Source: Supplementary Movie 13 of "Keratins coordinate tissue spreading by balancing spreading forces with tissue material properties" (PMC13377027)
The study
The authors film the enveloping cell layer (EVL), a thin, flat epithelium at the surface of the zebrafish blastoderm, as it spreads over the large yolk cell during epiboly. They ask what keratin intermediate filaments do in this tissue, using knockdown, tissue mechanics measurements and computer modelling.

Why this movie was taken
It is part of the examination of cell-cell junctions in keratin-deficient embryos. Green shows Occludin-b, a tight junction protein; the reporter line is not named in the text available. Two embryos are shown side by side: left, control morpholino ("Control MO"); right, keratin morpholino ("Keratin MO"; elsewhere in the study this is keratin 4 plus keratin 8 morpholinos injected at the one-cell stage). The printed clock runs from 04:10:00 to 12:13:10, apparently hours:minutes:seconds and probably time after fertilization, over 31 frames, about 16 min apart. A scale bar is drawn, but its length is not stated.

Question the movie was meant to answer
How do the level and location of Occludin-b in the EVL compare over time between control and keratin-knockdown embryos?

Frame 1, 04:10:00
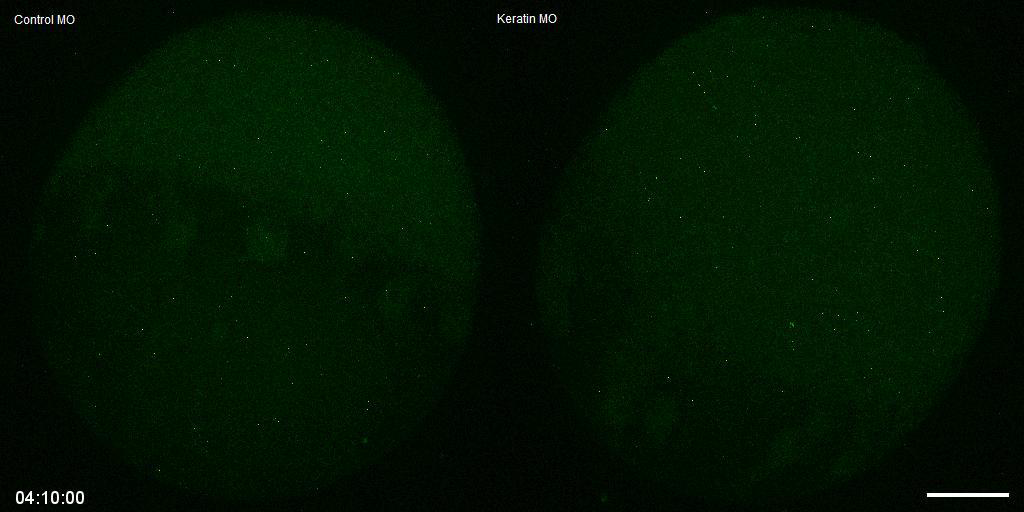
The zebrafish blastoderm sits on one large yolk cell and is covered by the EVL, a single sheet of flat cells sealed together by tight junctions. At the sheet's margin, junctions also couple the EVL to the yolk syncytial layer, the nucleated rim of yolk cytoplasm. From other work, actomyosin in this yolk layer pulls the margin toward the vegetal pole, and the EVL stretches until it encloses the yolk. Keratin filaments, anchored at desmosomes, should help the sheet bear that load. The experiment asks whether losing them changes how much Occludin-b, a transmembrane tight junction protein, reaches the junctions as tension builds.

Both embryos are probably at late blastula, around the onset of epiboly, and neither has a visible Occludin-b network: no cell outlines stand out from a faint, diffuse glow. The reporter is therefore probably still scarce, or not yet concentrated at junctions, and part of the glow may be autofluorescence. The isolated sharp specks look like detector noise rather than junctional puncta. In the control, the brighter cap over the animal side, with cell-sized patches along its lower border, probably marks the blastoderm. The keratin morphant has the same faint cap, border and patches, but it is tilted with its animal side toward the viewer, so only a small crescent of bare yolk shows. Its larger visible cap is therefore not evidence of faster spreading.

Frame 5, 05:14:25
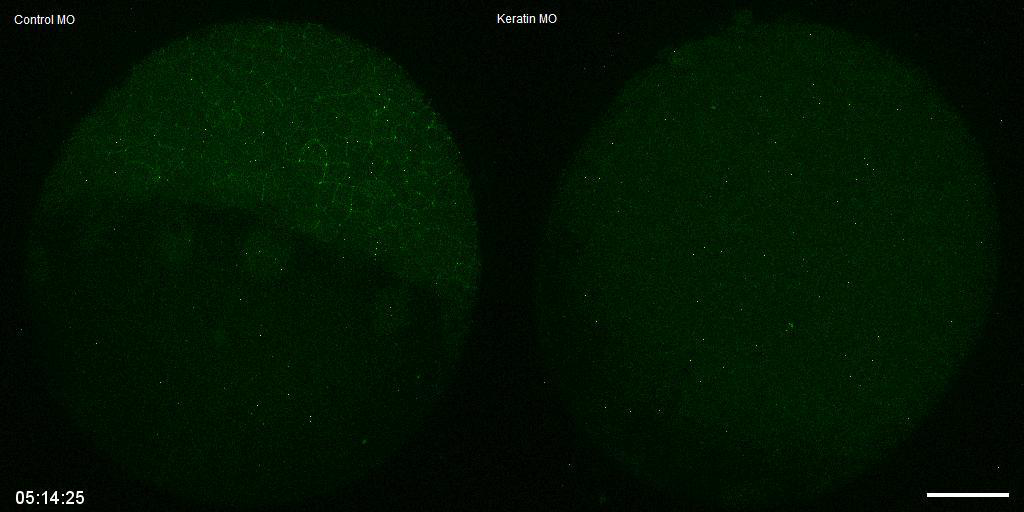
The control EVL is now building up Occludin-b at its cell-cell contacts. Faint outlines first emerged around 04:58, and by 05:14 thin, beaded lines trace many polygonal cells. The network is patchy: some cells are nearly encircled while neighbours show only fragments, as expected if junctions fill at different rates. Rising reporter production, delivery to existing tight junctions, or both could explain this; the diffuse signal that came first cannot separate them. The blastoderm border has barely advanced, shifting no further than the patches beside it, so this enrichment starts before most of the sheet's spreading.

The keratin morphant still shows no outlines above its diffuse glow. Weaker junctional recruitment, lower expression or a developmental delay would all fit, and a single embryo cannot rule out differing reporter dosage. Its faint blastoderm border moves toward the edge of view, but the patches beyond it move the same way, most of all by 04:26, so the embryo is probably rolling and the shift cannot be read as epiboly.

The patches I called cell-sized remain as broad, blurred islands beyond the control's border, larger than the outlined EVL cells, so they probably lie in the yolk cell.

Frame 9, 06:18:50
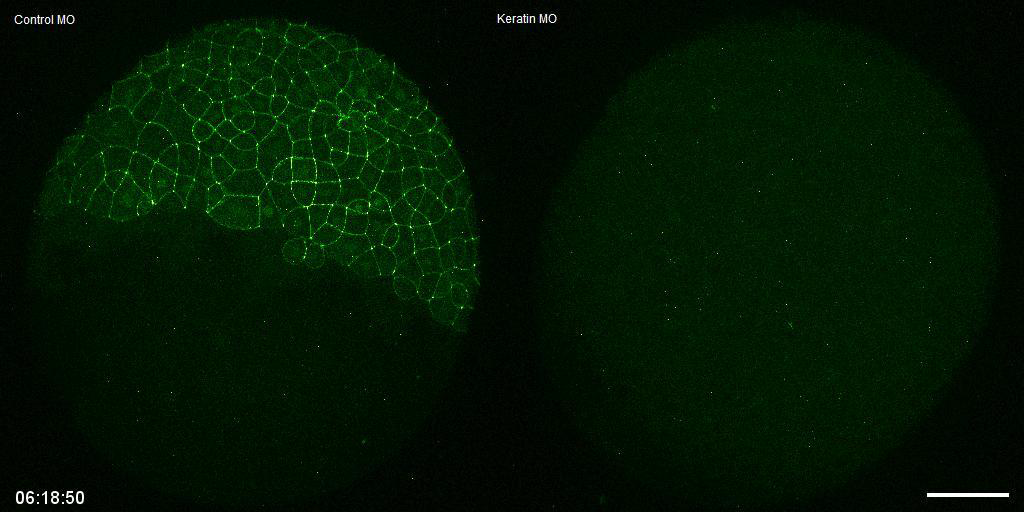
The control EVL has now joined its patchy contacts into a nearly continuous Occludin-b network, with the steepest gain after about 05:46. Signal inside the cells rises along with their borders, so growing reporter supply probably contributes, but the sharper rise at contacts shows that Occludin-b is concentrating there. The brightest spots sit at many vertices where three or more cells meet, places where sealing is geometrically difficult and tension may converge.

The margin moves only modestly toward the vegetal pole. Its cells are strongly outlined where they touch neighbours but faintly along their bulging front edges, facing the yolk. In other work, tight junction proteins such as ZO-1 accumulate at this EVL–yolk boundary as epiboly proceeds, so that enrichment may still be to come.

The keratin morphant still shows no outlines, about 80 minutes after the control's first appeared. A developmental delay would have to exceed that; low reporter expression remains possible. Its faint blastoderm border keeps moving toward the edge of view and the bare yolk crescent has almost gone, so its visible face is now nearly all blastoderm. How much of this is spreading, rather than the embryo rolling, cannot be separated.

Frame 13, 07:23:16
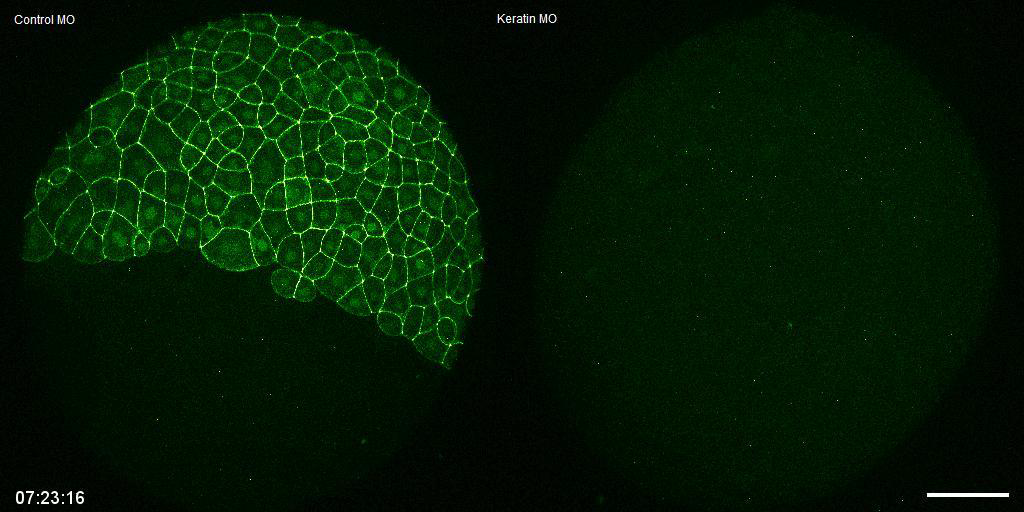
The control EVL now moves steadily toward the vegetal pole, its margin advancing roughly one marginal cell's length while Occludin-b keeps accumulating. Beaded contacts fill into brighter, more continuous lines, so the vertices stand out less. Recognisable groups, including the large marginal cell and its neighbours, largely keep their contacts as they move, so the sheet advances as a coupled tissue.

Many cells also gain a round central signal. It may be newly made Occludin-b in the secretory pathway around the nucleus, or tagged fragments within it; either would fit rising reporter supply. The yolk-facing edges gain only a thin line, still weaker than lateral contacts.

The keratin morphant shows neither outlines nor this internal signal. If junctional delivery alone had failed, reporter should have built up inside the cells, so low total reporter (reduced production, faster turnover or a weakly expressing embryo) now seems likelier. Its blastoderm border has left view by about 06:50 and tissue fills its visible face, so the missing network is not simply bare yolk; its spreading can no longer be followed.

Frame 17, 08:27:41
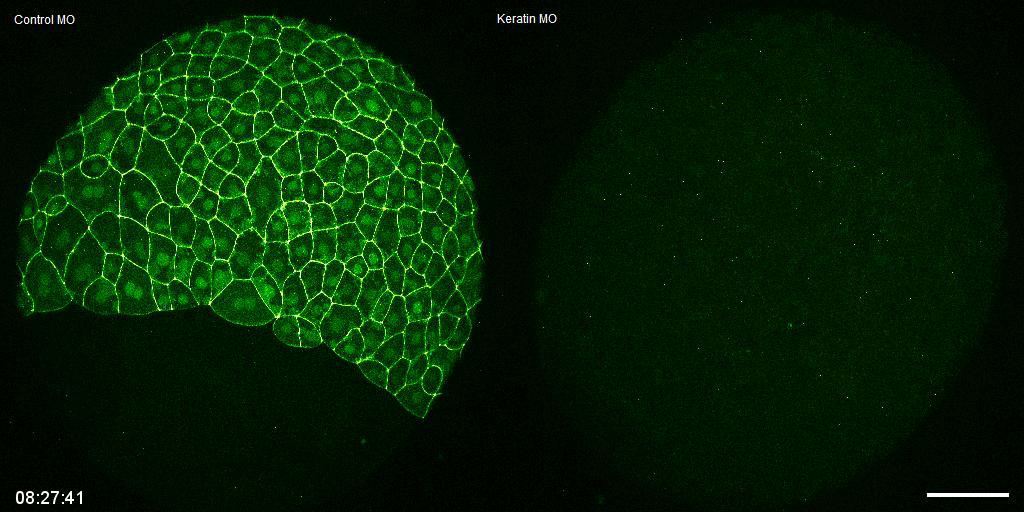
The control EVL is being drawn over the yolk somewhat faster than in the previous hour, and part of its front is tightening. Allowing for the embryo's curvature, the margin covers about 13–15 degrees of arc in this hour against about 10 before. Small marginal cells that bulged separately toward the yolk flatten into one smooth edge, while the large marginal cell and the pair beside it still bulge. This fits growing circumferential tension, probably from actomyosin in the adjoining yolk layer, though faster pulling of lagging cells could also straighten the edge. Occludin-b lines at lateral contacts brighten and stay unbroken as the sheet advances; the yolk-facing line also strengthens but stays at less than half their level above the cell interior.

The rounded internal signal strengthens too, and appears as pairs in several of the largest cells, including the large marginal one. I earlier favoured the secretory pathway, but these pairs look more like two nuclei in one cell, so some reporter, or a tagged fragment, may be in or around nuclei.

The keratin morphant still lacks outlines, about three and a half hours after the control's first appeared; only a slight graininess emerges by 08:27. A simple delay is now unlikely; an embryo carrying little or no reporter is not excluded.

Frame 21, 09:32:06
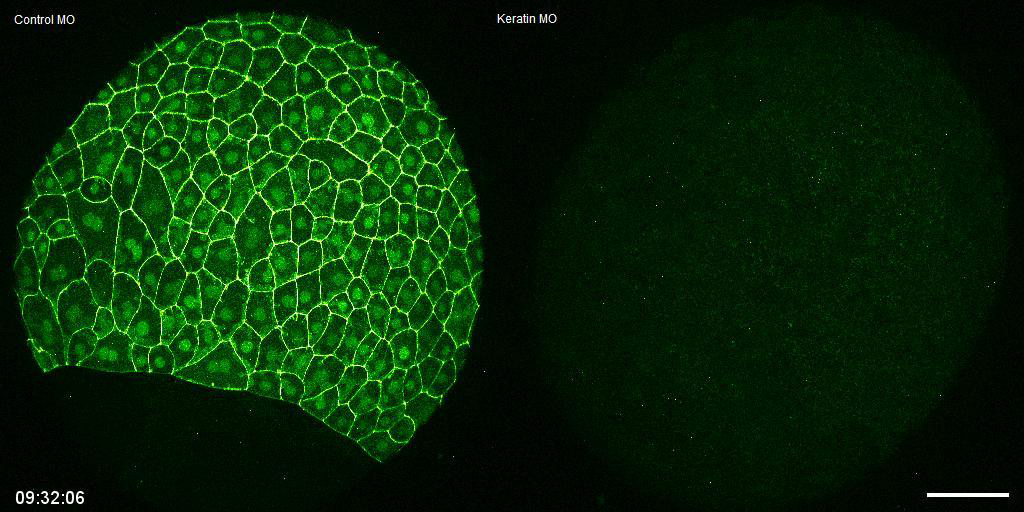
The control EVL is now drawn over the yolk behind a nearly smooth front, which suggests tension is being shared more evenly around its margin. The large marginal cell and the pair beside it lose their bulges by about 09:00. The large cell's free edge flattens and lengthens while the two small cells beside it narrow along the margin. The border is therefore not shortening evenly: some cells probably yield while others contract or are squeezed. Trailing and leading sections gain similar ground, so this smoothing does not clearly come from faster pulling of laggards. Farther back, a large cell lengthens toward the margin, as expected if the pull reaches several rows in.

Occludin-b lines stay continuous as cells deform, and the yolk-facing edge gains some bright puncta. Paired internal signals persist in the same cells without division, supporting two nuclei.

The keratin morphant develops a faint granular texture that strengthens through the hour. The grains drift together in one direction, so they belong to the embryo rather than to detector noise. They do not trace cell borders or form nuclear signals, so they may be traces of reporter inside cells or autofluorescence.

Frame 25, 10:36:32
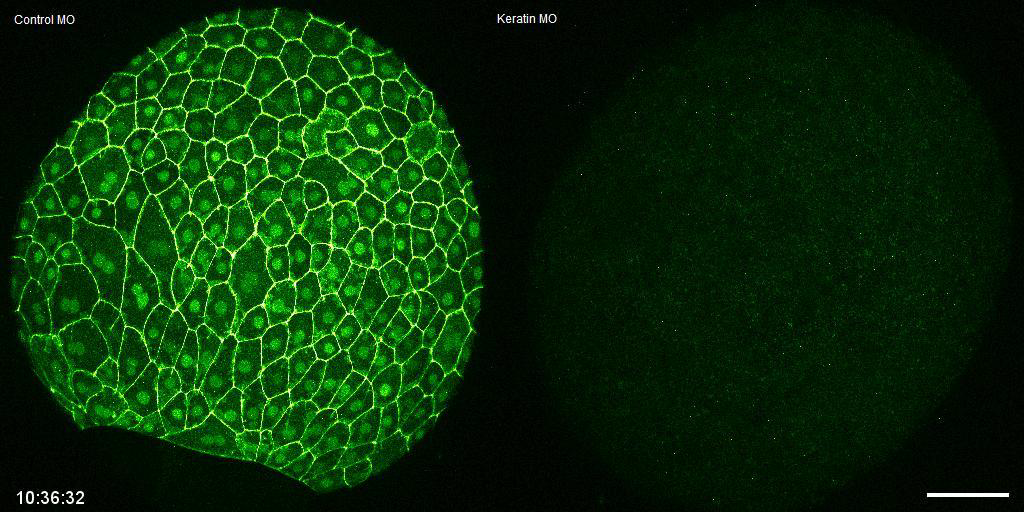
The control EVL is now closing over the narrowing vegetal half of the yolk, so its margin must shorten as it advances. The visible front's span shrinks by about a third, although curvature exaggerates this, and on the curved surface the front is still speeding up, covering roughly 23 degrees of arc in this hour. Cells several rows back narrow and lengthen toward the margin, and small marginal cells crowd together with shrinking surfaces. The large binucleate marginal cell instead flattens and spreads along the border. This fits uneven contraction within a ring under tension; in other work, some marginal cells also leave the border (PMC8034978), but I cannot confirm an exit here.

Nearer the animal pole, two cells lose their round nuclear signal and turn evenly granular by 10:36, one already blurring at 10:20. They are probably entering mitosis, with reporter or tag released as the nuclear envelope opens.

Occludin-b lines remain continuous through this crowding, so junctions are probably remodelling without visible gaps. The puncta on the yolk-facing edge mostly do not persist, leaving a thin line at well under half the lateral contacts' level.

The keratin morphant still lacks outlines, but its granular texture keeps strengthening and drifting. It is therefore a real, slow change in the embryo, though without cell borders it cannot be assigned to Occludin-b.

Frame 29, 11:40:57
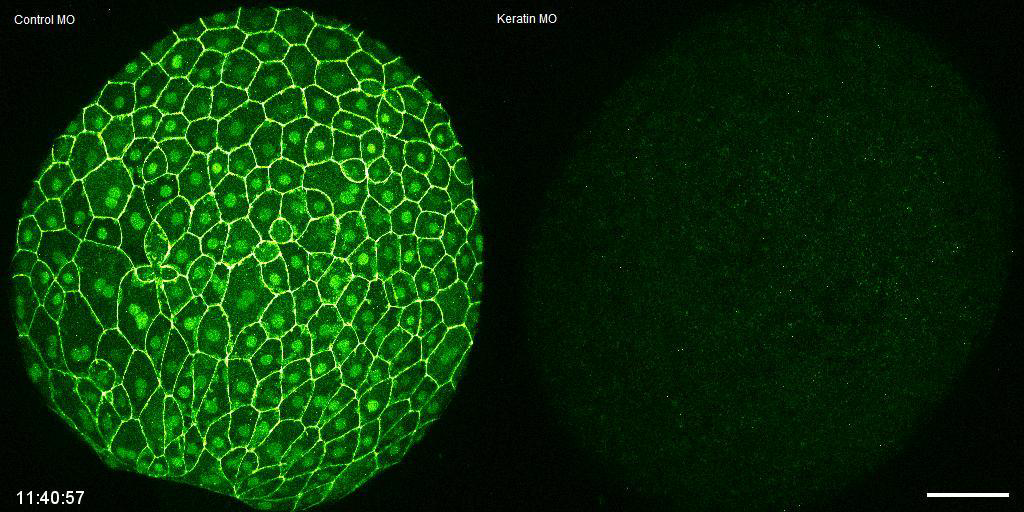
The control EVL is now dividing in many places while it stretches over the vegetal yolk. Nearer the animal pole, two cells that had lost their nuclear signal are each replaced by two smaller cells by 10:52, whose nuclear signals soon return. At least three more round up and split by 11:40, including a central cell that loses its nuclear signal by 11:24 and becomes two small round cells. Each daughter is outlined by Occludin-b, so tight junctions are probably rebuilt without a visible gap. This repeated loss and return strengthens the view that some reporter, or a tagged fragment, lies in nuclei. In other work, EVL divisions help release tissue tension but become negligible by about 60% epiboly (PMC13139408), so so many this late is unexpected.

Large cells divide differently. A binucleate cell near the margin loses its paired signal by 10:52, with small profiles beside it afterwards, and an elongated one is replaced by a pinwheel of several profiles at 11:40. It had probably carried extra genomes and centrosomes and cleaved along several planes, as multinucleate EVL cells do in rab25 mutants (PMC8034978); extrusion with fragmentation is less likely.

At the margin, the two small cells beside the large one round up behind it and narrow their yolk-facing edge almost to a point, as if leaving the border. The keratin morphant still lacks outlines.

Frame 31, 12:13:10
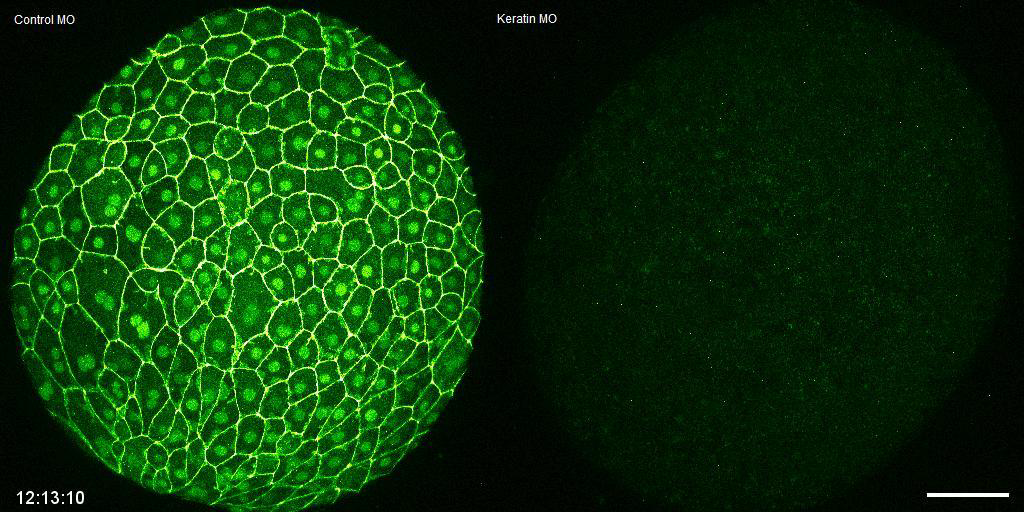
The control EVL is finishing its cover of the visible yolk, and its margin has almost passed from view by 12:13, so complete closure cannot be confirmed. The newest daughters spread into the sheet, each with a round nuclear signal, as expected when nuclei reform. The pinwheel's main profiles also enlarge and regain faint nuclear signals, which supports multiple cleavage over extrusion. One Occludin-b line there ends in a free hook, so separation or junction assembly may be incomplete.

Elsewhere, a central cell that still had a nucleus at 11:57 has lost it, and its cytoplasm turns granular, probably entering mitosis. A large neighbour's nuclear signal fades and spreads, perhaps on the same path. The surrounding Occludin-b network holds throughout.

The keratin morphant ends without an outline or nuclear signal. Its granular texture remains, faint but well above its early level, and still drifts slowly, so the tissue is intact and moving rather than lost from view. This pair therefore shows a lasting difference in detectable Occludin-b reporter, but one embryo cannot separate keratin loss from poor reporter expression. With its margin out of sight, the extent of its spreading remains unknown.

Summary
The EVL is a sealed epithelial sheet that stretches over the yolk as its margin moves vegetally, in other work pulled by actomyosin in the yolk syncytial layer. Its junctions must carry load and stay closed. In the control, no Occludin-b network is visible at 04:10. Faint contacts appear around 04:58, become nearly continuous by 06:18, and keep brightening as the sheet advances. Allowing for curvature, the margin speeds up, from about 10 degrees of arc per hour around 07:00 to about 23 by 10:36. Signal inside the cells rises too, so growing reporter supply probably contributes alongside junctional recruitment. From about 08:27 to 09:32 the bulging margin smooths, as expected if circumferential tension grows. By 10:36 the margin has shortened while cells behind it lengthen, and Occludin-b contacts stay mostly unbroken. Several cells enter mitosis and divide between about 10:20 and 11:40, and the margin has almost left view by 12:13; closure is not seen. The keratin morphant never shows junctional outlines or nuclear signal. Its faint blastoderm border leaves view by about 06:50, partly because the embryo rolls, and a weak drifting granularity grows from about 08:27.

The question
The movie answers this partly. In the control, Occludin-b rises strongly and concentrates at cell-cell contacts, with weaker signal at the yolk-facing edge and some in or around nuclei (06:18:50, 08:27:41, 10:36:32, 12:13:10). In the keratin morphant, mean signal stays near its starting level in the same frames, so the level differs clearly in this pair. Location cannot be compared, because the morphant has no resolvable junctions, and its late granularity could be weak reporter or autofluorescence. Absence of strong intracellular build-up argues against failed junctional delivery alone and favours low total reporter. Keratin loss could cause that, but so could an embryo lacking the reporter, poor expression or delay, although delay alone is unlikely after seven hours. In the study's companion E-cadherin and Jup-a movies, keratin morphants do show labelled tissue and a margin that advances more slowly than the control's. Near-absence of reporter from the start is therefore peculiar to this movie, and more embryos of confirmed genotype are needed.

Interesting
First, round signals, paired in large control cells, persist for hours, disperse before division and return in daughters. Some reporter or a cleaved tag is probably nuclear (fairly sure), and the paired cells binucleate (fairly sure). A nuclear marker, an Occludin-b antibody and a blot for free tag would test this.

Second, the yolk-facing edge stays weaker in Occludin-b than lateral contacts. Above the cell interior it rises from about a fifth of their level at 06:51 to about half at 09:32, then falls back slightly. That boundary may have a different junction composition, or only the EVL side may contribute reporter (moderately sure of the pattern, unsure of the cause). Co-imaging ZO-1 and expressing tagged Occludin-b in the yolk layer would separate these.

Third, at least five ordinary divisions cluster late, although EVL division is reported to be negligible after about 60% epiboly (PMC13139408), and a large elongated cell is replaced by a pinwheel of small profiles around 11:40. The pinwheel suggests multipolar cleavage of a polyploid cell, as described for multinucleate EVL cells in rab25 mutants (PMC8034978), with extrusion less likely (low to moderate confidence). Whether such divisions relieve tension here is a guess. Faster imaging with membrane, histone and centrosome markers, plus laser cuts before and after division, would test it.

